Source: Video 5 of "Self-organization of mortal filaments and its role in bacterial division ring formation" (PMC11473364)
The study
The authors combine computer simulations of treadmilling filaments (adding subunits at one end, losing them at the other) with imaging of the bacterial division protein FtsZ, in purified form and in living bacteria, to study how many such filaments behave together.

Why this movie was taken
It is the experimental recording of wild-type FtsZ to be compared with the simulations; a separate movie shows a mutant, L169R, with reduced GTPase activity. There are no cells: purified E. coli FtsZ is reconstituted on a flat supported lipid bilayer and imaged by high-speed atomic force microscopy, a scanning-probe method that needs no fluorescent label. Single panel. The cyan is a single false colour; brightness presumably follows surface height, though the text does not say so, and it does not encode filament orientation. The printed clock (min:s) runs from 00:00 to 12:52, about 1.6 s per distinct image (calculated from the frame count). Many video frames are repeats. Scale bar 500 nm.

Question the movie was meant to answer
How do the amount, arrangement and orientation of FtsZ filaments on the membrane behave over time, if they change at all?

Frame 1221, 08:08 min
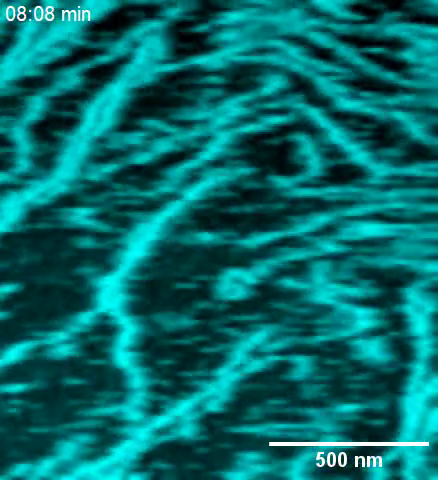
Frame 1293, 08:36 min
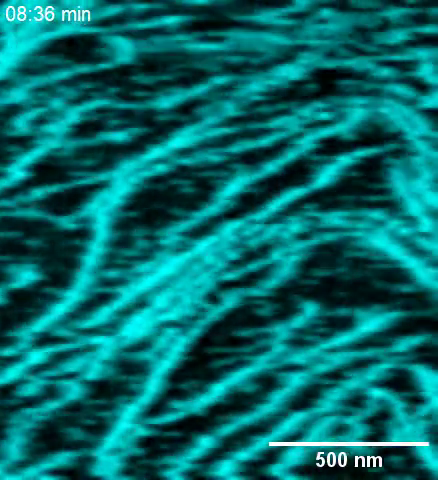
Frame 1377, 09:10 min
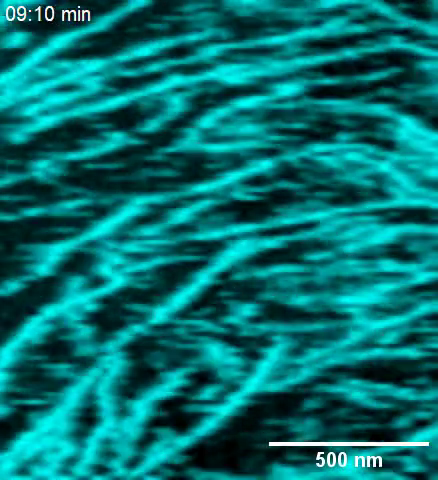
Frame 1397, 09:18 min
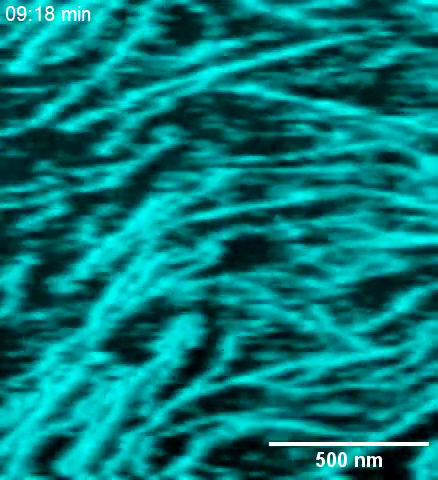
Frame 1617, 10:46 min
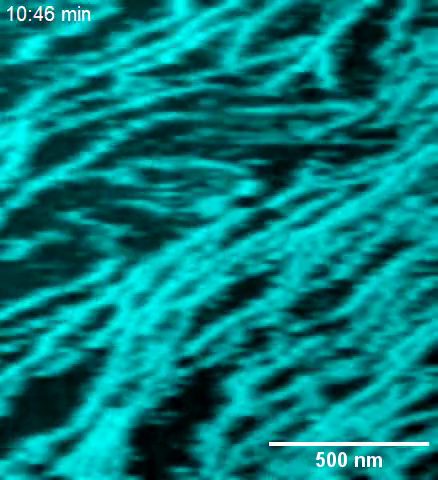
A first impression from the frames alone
A shared filament direction lasts for minutes while the filaments carrying it change within seconds. Frames: from about 07:27 inclined filaments mostly rise along one diagonal, and the bias survives to 12:52. Until about 10:46, however, most individual bundles cannot be matched between images under 2 s apart. Established knowledge: treadmilling at the roughly 40 nm/s cited in the notes moves an end only about 65 nm per image, too little to replace whole filaments. Inference: the direction is a collective memory held by neighbours, with fast sliding, swinging or exchange on top of slow sorting. Loss of misaligned filaments would explain the slow part but not the fast part. A fixed bias from the substrate, flow or scanning could also hold the direction.

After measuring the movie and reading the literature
Filament direction outlasts the filament pattern
In one crowded layer of the bacterial division protein FtsZ, the filament pattern is mostly rearranged between images under two seconds apart, yet the local direction in which filaments lie is partly remembered for about a minute and the overall direction turns only slowly.

FtsZ filaments on a flat membrane become crowded and roughly parallel in this recording. The first reader proposed that the shared direction lasts for minutes while the filaments change within seconds. What cannot be tested comes first: there is one wild-type field, one scan setting, and no tracked filament, so the cause stays inferred.

The observation holds. From about 07:27, 204 of 204 images have most inclined filament pixels rising to the right; before that the split is near even. Yet adjacent images 1.6 s apart hardly match (0.08 dense, 0.14 final), whereas the L169R mutant gives 0.55-0.64 at 1.8 s. Shifting images or patches does not restore the match, and noise is too small to explain it.

At equal smoothing, with mean direction removed, dense-phase direction outlives pattern in 111 of 118 pairs at 10 s and 81 of 87 at a minute. A texture measure that ignores direction fades like the pattern, so the memory there is of direction.

Three results narrow the claim. In the final sheet the non-directional texture lasts as long as direction, so nothing special to direction is shown there. The mutant also keeps direction longer than pattern, in every pair at about a minute, so only the fast initial loss sets wild type apart. And direction is not fixed: it turns about 20 degrees, and local maps from early in the ordered phase do not predict the final ones. The last point argues against mica or scan axis as sole holder, although FtsZ alignment with mica is documented. A coverage step at frames 1621-1625 looks like a change in imaging; direction crosses it.

The authors' treadmilling simulation keeps a smoothed pattern correlation of 0.69 after 10 s, against 0.06 in the experiment. At 10 s its pattern even outlasts its direction, the reverse of the experiment. Its kinetics therefore do not give the fast part. Sideways filament motion in a crowded layer is my preferred cause; tip-driven motion could contribute, and the mutant is only a partial control.

The ingredients are in print. Dunajova et al. report hard-to-track moving filaments, fast lateral fluctuations, nematic order with long-lived defects and more static L169R, probably in the same data. The source paper plots order against density and time, not the two memories. What remains new is a measurement in one field and a possible gap in the simulation. The supplementary time axis and movie clock differ by about 25%, which should be settled before rates are quoted.

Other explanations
(1) Scanning tip drives the fast motion. For: tapping probe, one scan setting, horizontal streaks. Against: same kind of imaging leaves L169R stable, but that protein is stiffer and less mobile, so this is a weak control. About 25% as main cause.
(2) Substrate or mica holds the direction. For: FtsZ bundles following mica through a bilayer (PMC6566678). Against: turns about 20 deg, early local maps do not predict late ones, no bias before image 280. About 7% as sole holder; a weak bias remains possible.
(3) Scan axis holds the direction. For: unmasked tensor is pulled to about 2 deg. Against: bias survives removal of near-horizontal ridges and turns. About 3%.
(4) Noise, drift or jitter lowers image correlation. Against: checks. About 3%.
(5) Birth and death of filaments alone. Against: the simulated turnover is far slower to erase the pattern; real turnover may be faster. About 5%.
(6) General persistence of slow texture, not direction. Rejected for the dense phase, NOT rejected for the final sheet.
(7) Printed interval wrong. Fig. S16b runs to about 960 s with a density jump near 800 s; the movie clock ends at 772 s with the jump near 644 s. Two seconds per image would give 966 and 806 s. A 25% change does not explain the effect.

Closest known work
Nearest: PMC10709145, Dunajova et al. 2023 (opened). The source says its AFM data come from its ref. 9; that this is ref. 9 is my inference. Same: wild-type filaments move quickly in and out of view and are hard to track, neighbours show fast lateral fluctuations, crowded layers are nematic, defects have limited mobility and usually outlast observation, L169R is more static. Left as new: paired memory times for pattern and direction in one field, and the mismatch with the 2024 treadmilling simulation.
PMC6917738, Caldas et al. 2019 (opened): orientation fields and image autocorrelation of FtsZ networks by fluorescence, fast reorganisation without ZapA; coarser scale, and no comparison of the two memories in passages read.
PMC6566678 (opened): tethered FtsZ bundles align with mica; slow.
PMC7914567 (search result only): HS-AFM of S. aureus FtsZ; not opened.

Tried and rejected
Alternate up-down scanning, by row-wise correlation of odd and even pairs: no sign. Rigid and local shifts: little gain. First scale-matched script returned nothing; rerun covered only the main movie, and the mutant was added later. Unmasked structure tensor gives spurious horizontal order of 0.33-0.5 in images before 280, so it was replaced by mean-subtracted fields and masked angles. Simulation repeats removed, leaving 124 images about 10 s apart. Texture-energy control added: it supports a direction-specific memory in the dense phase and fails to in the final sheet.

